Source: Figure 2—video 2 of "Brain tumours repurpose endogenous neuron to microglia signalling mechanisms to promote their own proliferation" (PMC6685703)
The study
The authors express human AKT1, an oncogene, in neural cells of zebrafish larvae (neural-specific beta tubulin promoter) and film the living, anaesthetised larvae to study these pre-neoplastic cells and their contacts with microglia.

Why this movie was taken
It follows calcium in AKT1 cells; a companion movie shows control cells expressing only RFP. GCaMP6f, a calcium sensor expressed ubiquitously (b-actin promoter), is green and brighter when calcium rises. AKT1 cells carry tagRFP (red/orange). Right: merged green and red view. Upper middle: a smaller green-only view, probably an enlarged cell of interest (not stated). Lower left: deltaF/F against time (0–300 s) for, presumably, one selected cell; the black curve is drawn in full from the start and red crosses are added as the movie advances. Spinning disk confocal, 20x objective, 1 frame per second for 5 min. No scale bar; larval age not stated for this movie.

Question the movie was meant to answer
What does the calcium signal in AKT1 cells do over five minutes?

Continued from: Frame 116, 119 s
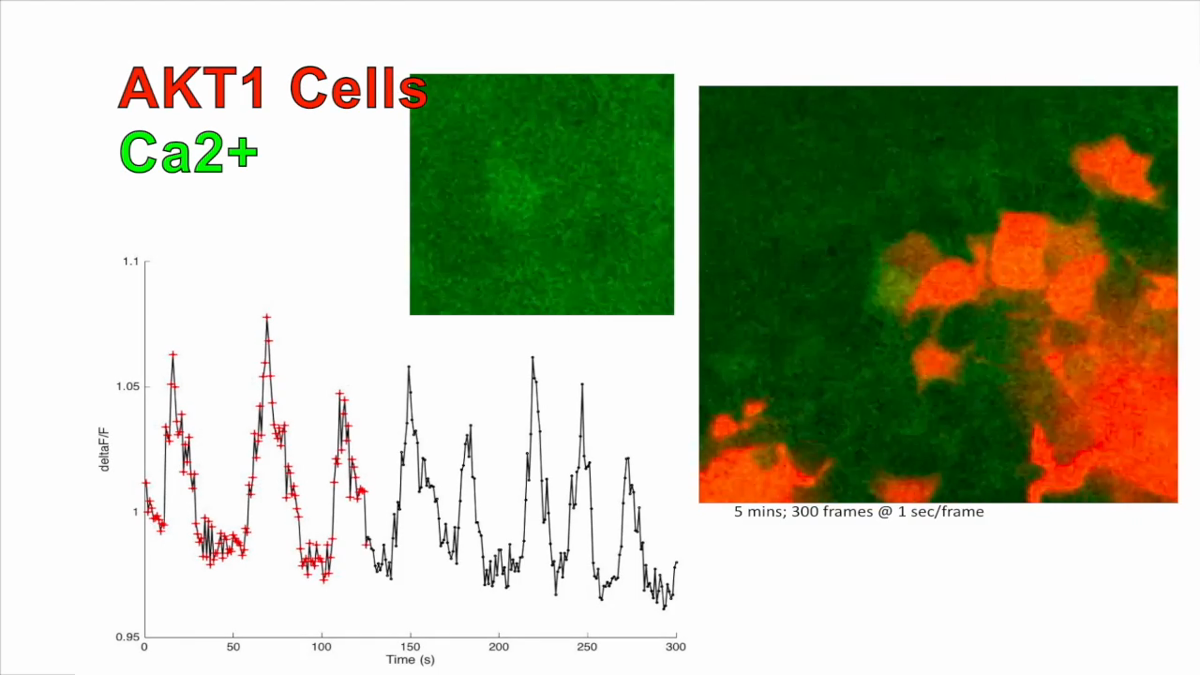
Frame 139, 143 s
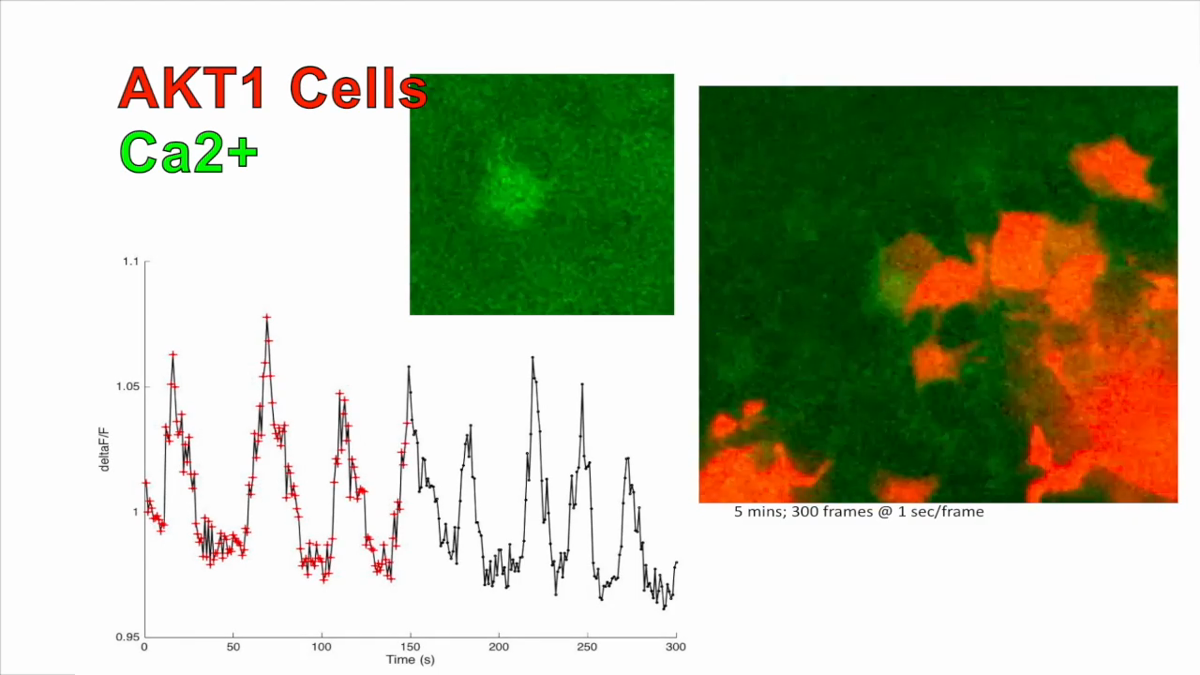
The measured cell finishes clearing its third calcium rise, rests briefly and starts a fourth. On the trace, GCaMP6f settles between about 0.97 and 0.985 until roughly 139 s, then climbs unevenly to about 1.035 by 148 s. This nine-second climb is nearly twice as long as the third, so calcium entry or release probably builds in stages before it outpaces the pumps.

The rise starts only about 34 s after the third, against 45 and 49 s before, loosening the rhythm I suggested. The rests have shortened from about 25 to 17 and now roughly 13 s, without following the size of the preceding rise, which again argues against a simple store-refilling timer. Variable input or chance triggering of release would fit better.

The angular cell in the enlarged view vanishes, returns faintly, then brightens strongly in the same place. The cluster-edge cell brightens with it, about halfway toward its peaks, while its neighbours stay steady, so the match between the two views holds for a fourth cycle.

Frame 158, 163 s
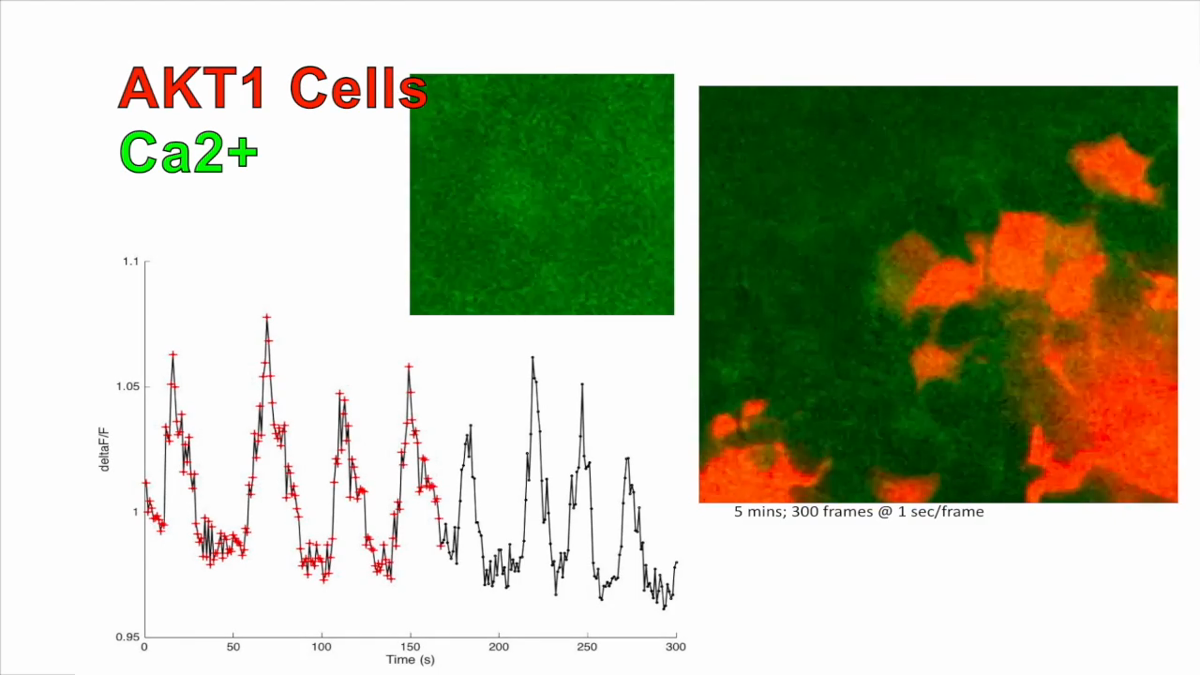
The measured cell peaks in its fourth calcium rise and clears most of it, again in stages. On the trace, GCaMP6f reaches about 1.058 at 149 s, drops to near 1.01 by 155 s, rebounds slightly, holds around 1.01 for roughly eight seconds, then falls to about 0.99 by 167 s, not quite at rest.

The peak nearly matches the first rise, yet the shoulder is about 0.02 lower. The sinking baseline explains only part of that, so the brief strong phase and the weaker one probably vary somewhat independently. Store release followed by smaller membrane entry could do this, as could a burst of firing that tapers off; the sensor cannot tell them apart.

The angular cell in the enlarged view is brightest near the peak, then fades in place to a trace. The cluster-edge cell brightens clearly at the same time. Its signal is strongest in the body that carries faint tagRFP at rest and spills past that label only at the outer margin, so a weakly labelled AKT1 cell fits best, with an overlapping unlabelled cell still possible.

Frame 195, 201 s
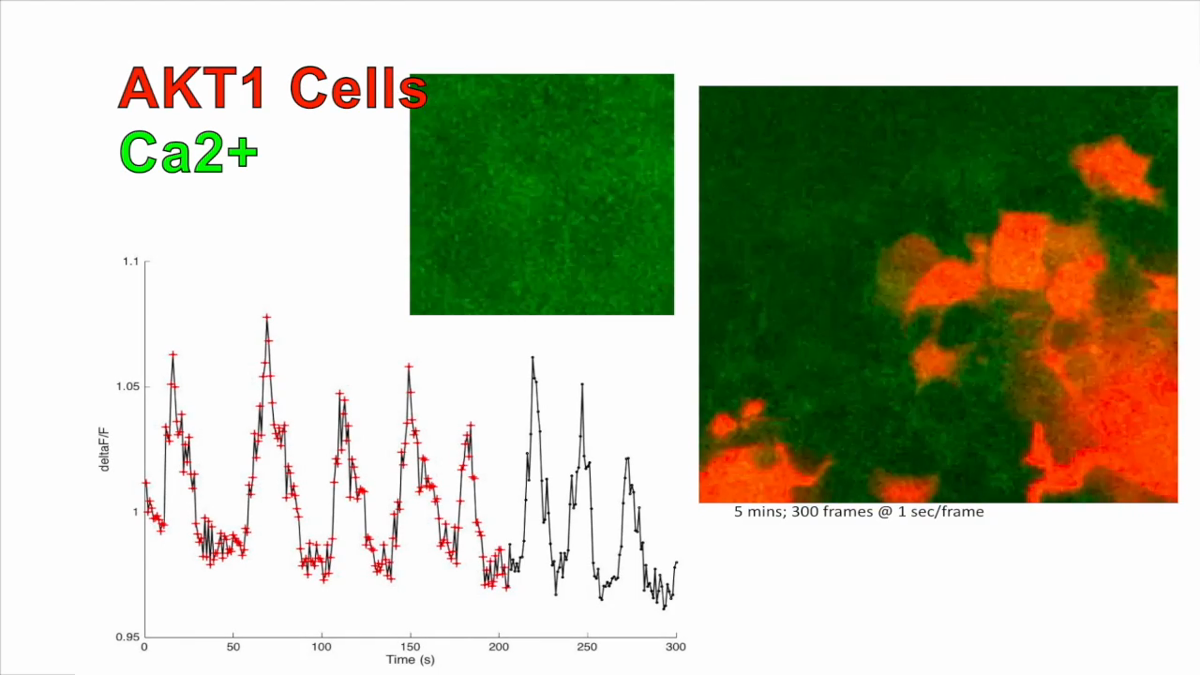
The measured cell completes a fifth calcium rise, the weakest so far, and returns to rest. On the trace, GCaMP6f hovers near 0.985 until about 176 s, climbs to about 1.035 by 184 s, then falls to about 0.97 by 193 s and stays near 0.975. The fall slows only briefly near 1.00, so the weaker late phase of calcium entry or release was probably short or small this time.

The preceding rest, about 8 s, was also the shortest. Across the last four rises, longer rests have loosely preceded larger peaks, so partial recovery of stores or release channels could limit size without setting timing; I had dismissed refilling only as a timer.

The angular cell in the enlarged view brightens and fades in place with the trace, as does the cluster-edge cell, while its tagRFP-positive neighbours stay steady. At the peak, GCaMP6f again fills the faintly tagRFP-positive body and reaches a little beyond it at the outer margin, so an adjacent unlabelled cell stays possible but less likely.

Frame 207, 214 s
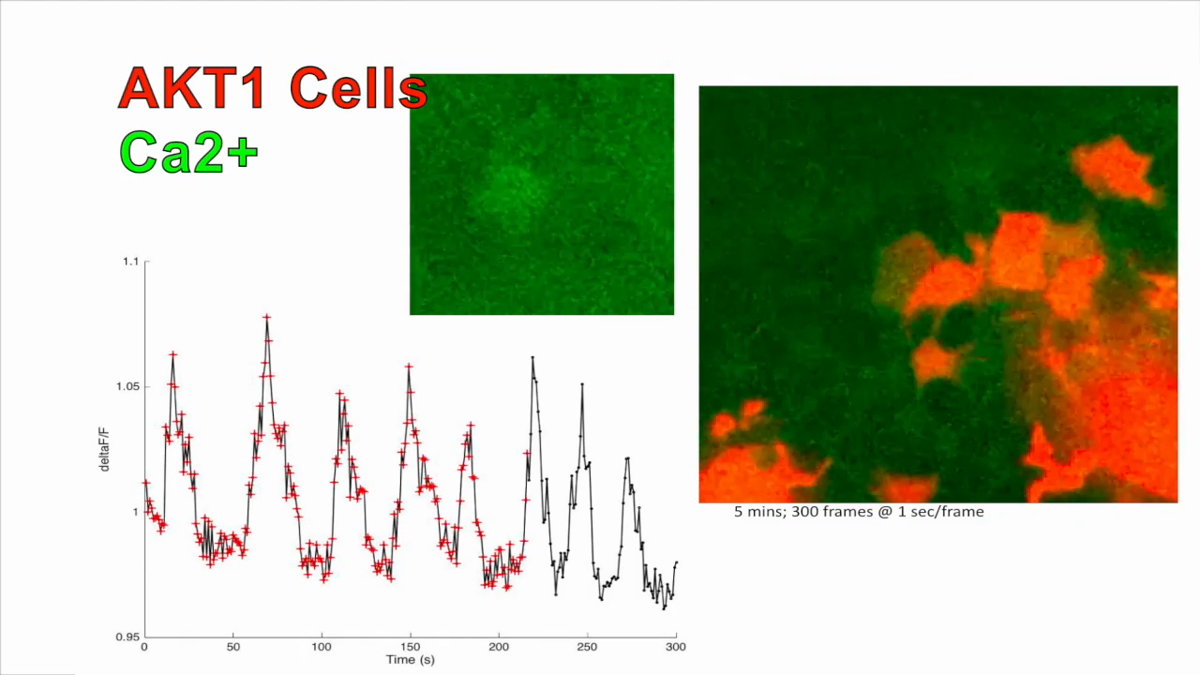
The measured cell stays at rest for nearly 20 s in all, then starts a sixth calcium rise. On the trace, GCaMP6f scatters between about 0.97 and 0.985 until roughly 212 s, then climbs to about 1.023 by 216 s. Calcium entry or release therefore overtakes the pumps within a few seconds, nearer the pace of the third rise than the slow fourth.

This rest is more than twice the previous one, and the predrawn curve puts the coming peak near 1.06, well above the fifth. That fits partial recovery of stores or release channels limiting size, though the relation remains loose.

The angular cell in the enlarged view is barely detectable during the rest, then brightens in its usual place. The cluster-edge cell has barely begun to change in the merged view, which trails the enlarged one by about a second. Elsewhere no other cell shows a rise of its own: the faint GCaMP6f texture near two small, separate tagRFP-positive cells only flickers for single seconds, as it has throughout.

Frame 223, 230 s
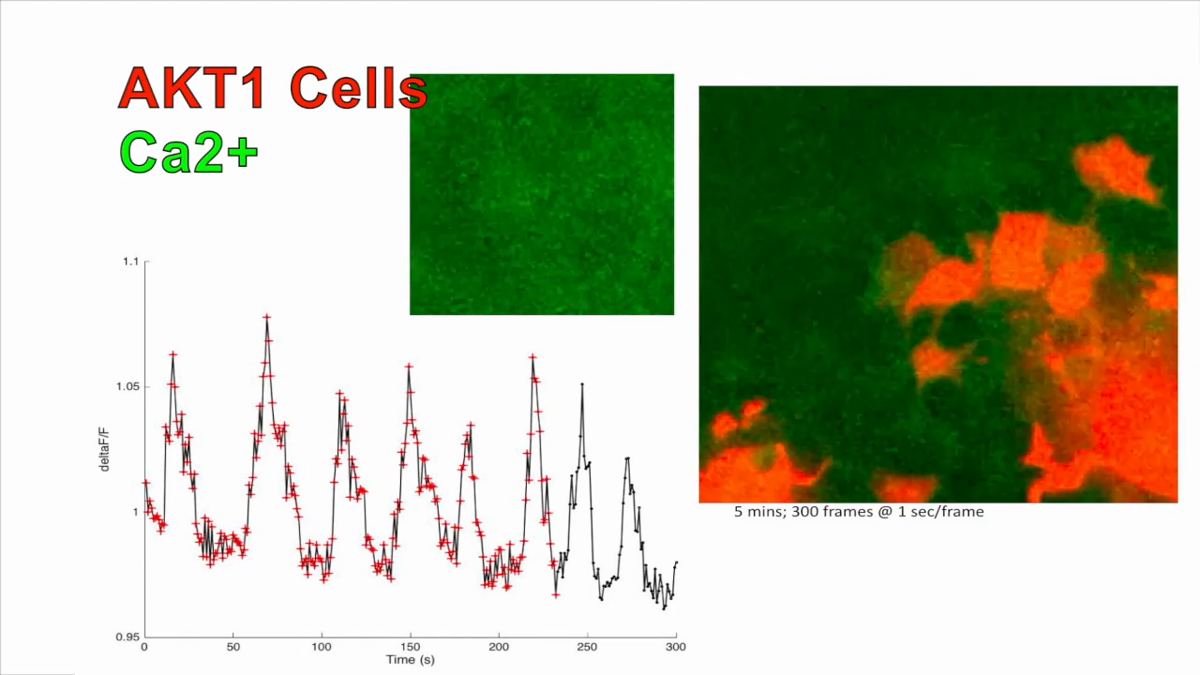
The measured cell peaks in its sixth calcium rise and clears it almost completely, in under 20 s. On the trace, GCaMP6f reaches about 1.062 at 219 s, falls to near 1.00 by 225 s, rebounds to about 1.013, then drops to 0.967 by 232 s. The late phase is brief here, so weaker calcium entry or release probably stopped early, letting the pumps finish.

Near the peak, the angular cell in the enlarged view brightens along its tapering extension as well as its body, so the rise reaches the process; both then fade in place. The cluster-edge cell follows, and its extension lies along the side of the rounded, faintly tagRFP-positive neighbour, whose interior stays nearly steady. A labelled cell in direct contact with the active one therefore does not share its rise.

This peak fits the link between long rest and large rise, but the predrawn curve shows about 1.05 after only a few seconds' rest, which would weaken it.

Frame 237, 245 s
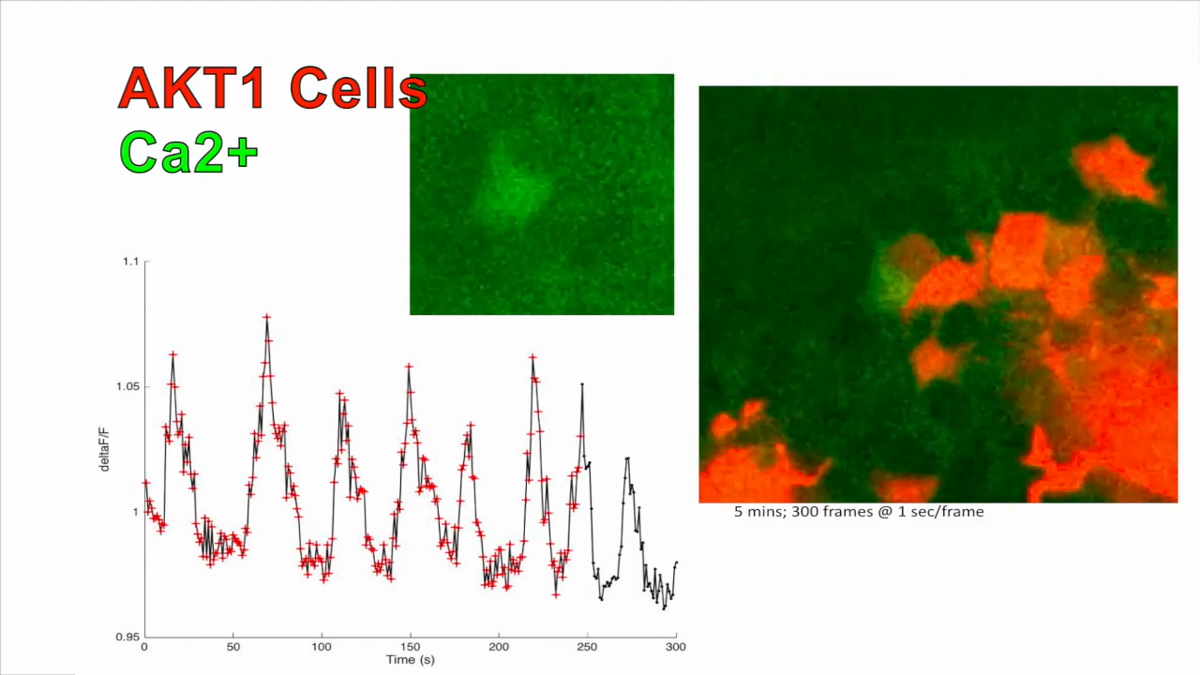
The measured cell rests for only about seven seconds, then begins a seventh calcium rise in two stages. On the trace, GCaMP6f recovers from 0.967 to about 0.98, steps to about 1.015 by 241 s, dips slightly, then climbs to about 1.03 by 246 s. Calcium entry or release probably starts weakly, is nearly balanced by the pumps, then strengthens, as it might if calcium promotes further release from its own stores.

This rise starts less than 30 s after the sixth, the shortest interval yet. The predrawn curve peaks near 1.05 a second later, above the fifth rise after a similarly short rest, so recovery time alone does not set size.

The angular cell in the enlarged view reappears faintly, then brightens in place. At the cluster edge, GCaMP6f again fills the angular body beside the rounded neighbour. Most of this body showed faint tagRFP at rest, so a weakly labelled AKT1 cell fits, though an overlapping unlabelled one remains possible.

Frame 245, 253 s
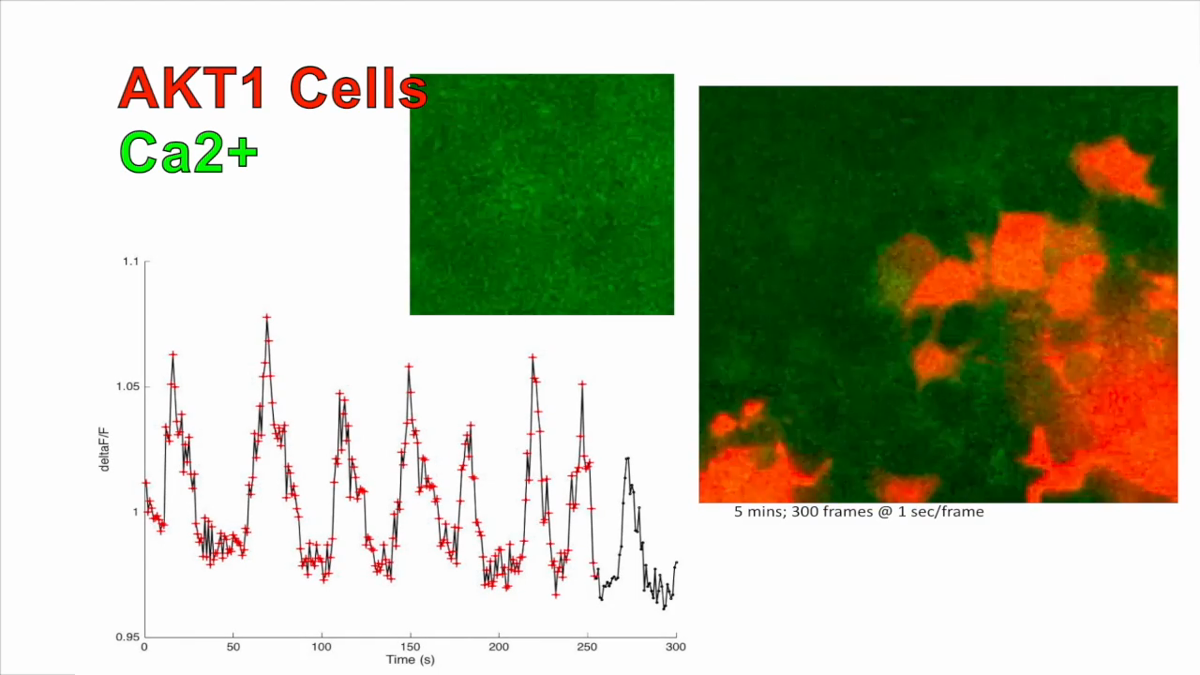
The measured cell peaks in its seventh calcium rise and clears it completely, ending the shortest rise so far at about 15 s. On the trace, GCaMP6f tops out at 1.05 at 247 s, drops to about 1.02 within two seconds, holds there until roughly 251 s, then falls to 0.975 by 254 s. The brief hold suggests weaker calcium entry or release balancing the pumps before it stops.

Both falls take only a few seconds, so this cell can clear calcium quickly. That makes slow clearance a less likely reason for the long tails of earlier rises and favours lingering entry or release. The peak, now confirmed, exceeds the fifth after a similar rest, weakening the link between recovery and size.

The angular cell in the enlarged view is brightest near the peak, then fades in place until barely detectable. As the cluster-edge cell dims, faint tagRFP shows through part of its outer flank, favouring a weakly labelled AKT1 cell without excluding overlap.

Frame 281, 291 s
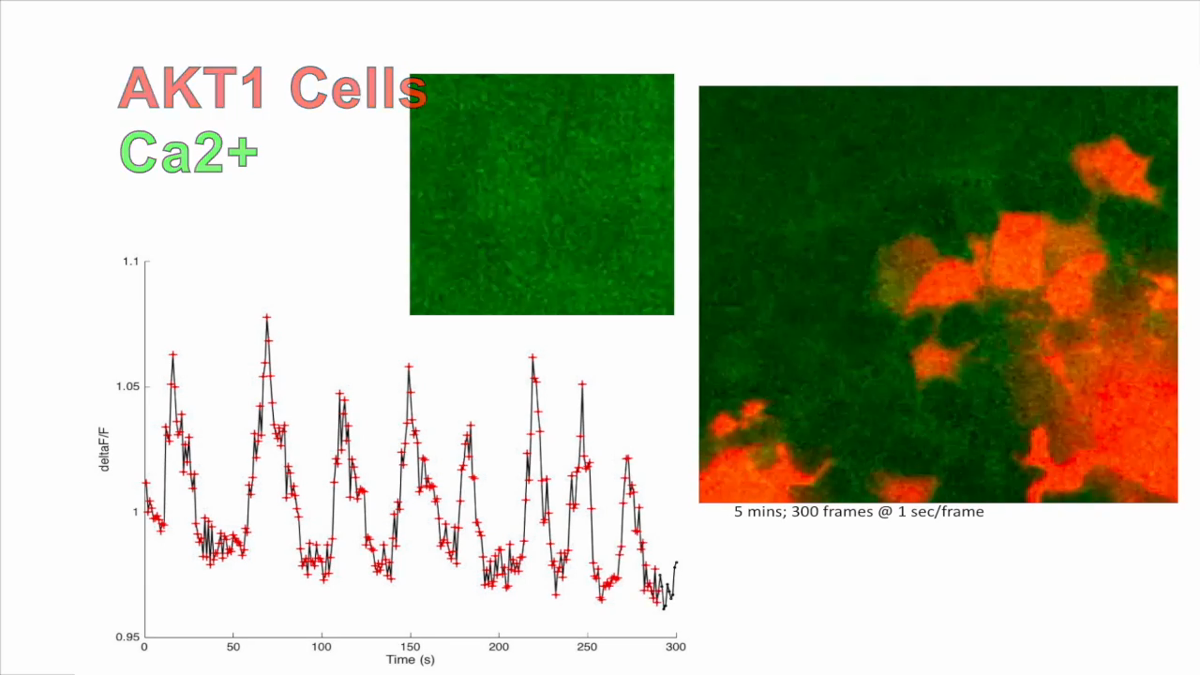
The measured cell rests for about 12 s, then completes an eighth calcium rise, the lowest peak of the recording. On the trace, GCaMP6f stays between about 0.965 and 0.975 until 267 s, climbs to 1.022 by 273 s, steps down through about 1.01 and returns to about 0.97 by 284 s, remaining near there to about 290 s. Measured from its lower baseline, this rise of about 0.05 roughly matches the fifth, so it does not clearly show the activity running down.

A longer rest than before the seventh rise preceded a smaller one, further weakening store recovery as the control of size. Intervals between starts have shortened from 45–49 s to about 28 s, suggesting quickening, perhaps through a more excitable cell or changing input, though eight rises are few.

The angular cell in the enlarged view and the outer flank of the cluster-edge cell brighten and fade with the trace. The movie therefore shows repeated, largely local calcium rises in a probable AKT1 cell; attributing them to AKT1 requires the control.

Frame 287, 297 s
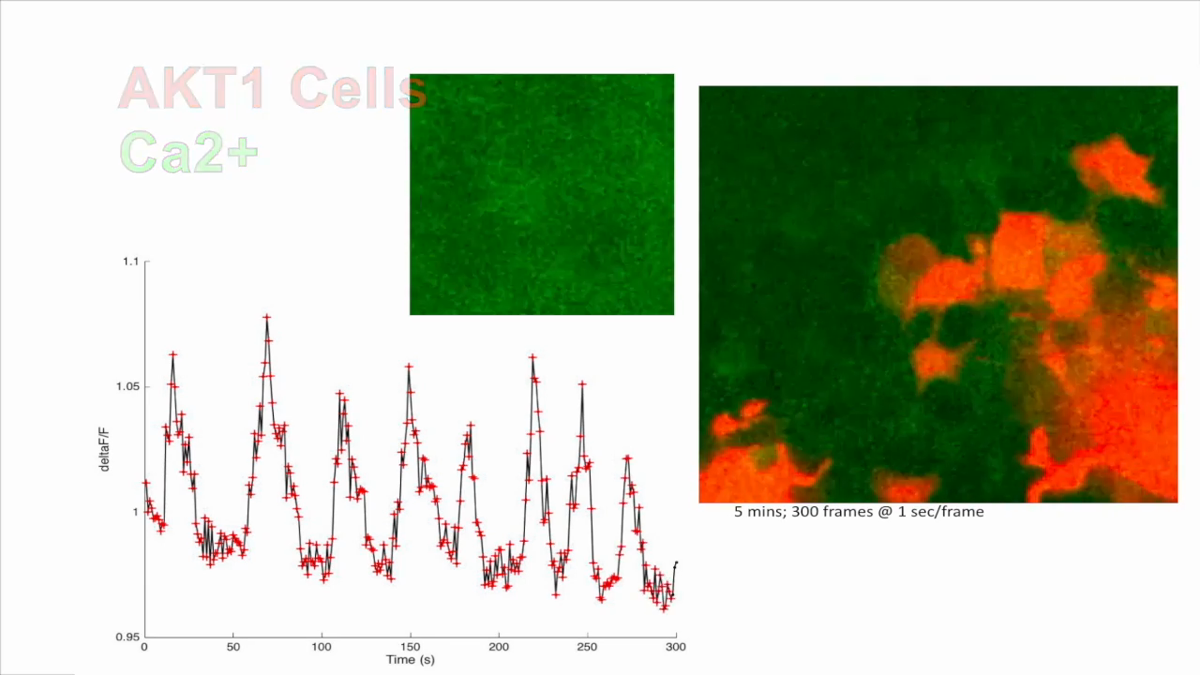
The measured cell stays at rest as the recording ends, with pumps and leak in near balance and no ninth calcium rise established. On the trace, GCaMP6f scatters between about 0.96 and 0.97 to roughly 298 s. The drawn curve finishes near 0.98, an upturn within the usual scatter. A new rise about now would fit the recent intervals of roughly 28 s, but the movie stops too soon to test that. The angular cell in the enlarged view is at most a faint patch.

Away from it, a small GCaMP6f patch shows within the tagRFP-positive cells below the two small separate ones. It marks a gap in their tagRFP that has been there throughout, and its signal only fluctuates, so it is probably an unlabelled cell or cell part seen between labelled ones and gives no good evidence of a second active cell.

Resting signal has sunk about 2% since the first rest, probably through bleaching, since the surrounding tissue dims slightly too, yet rises kept recurring. Over five minutes the measured cell therefore showed eight irregular calcium rises, each lasting about 15–30 s.

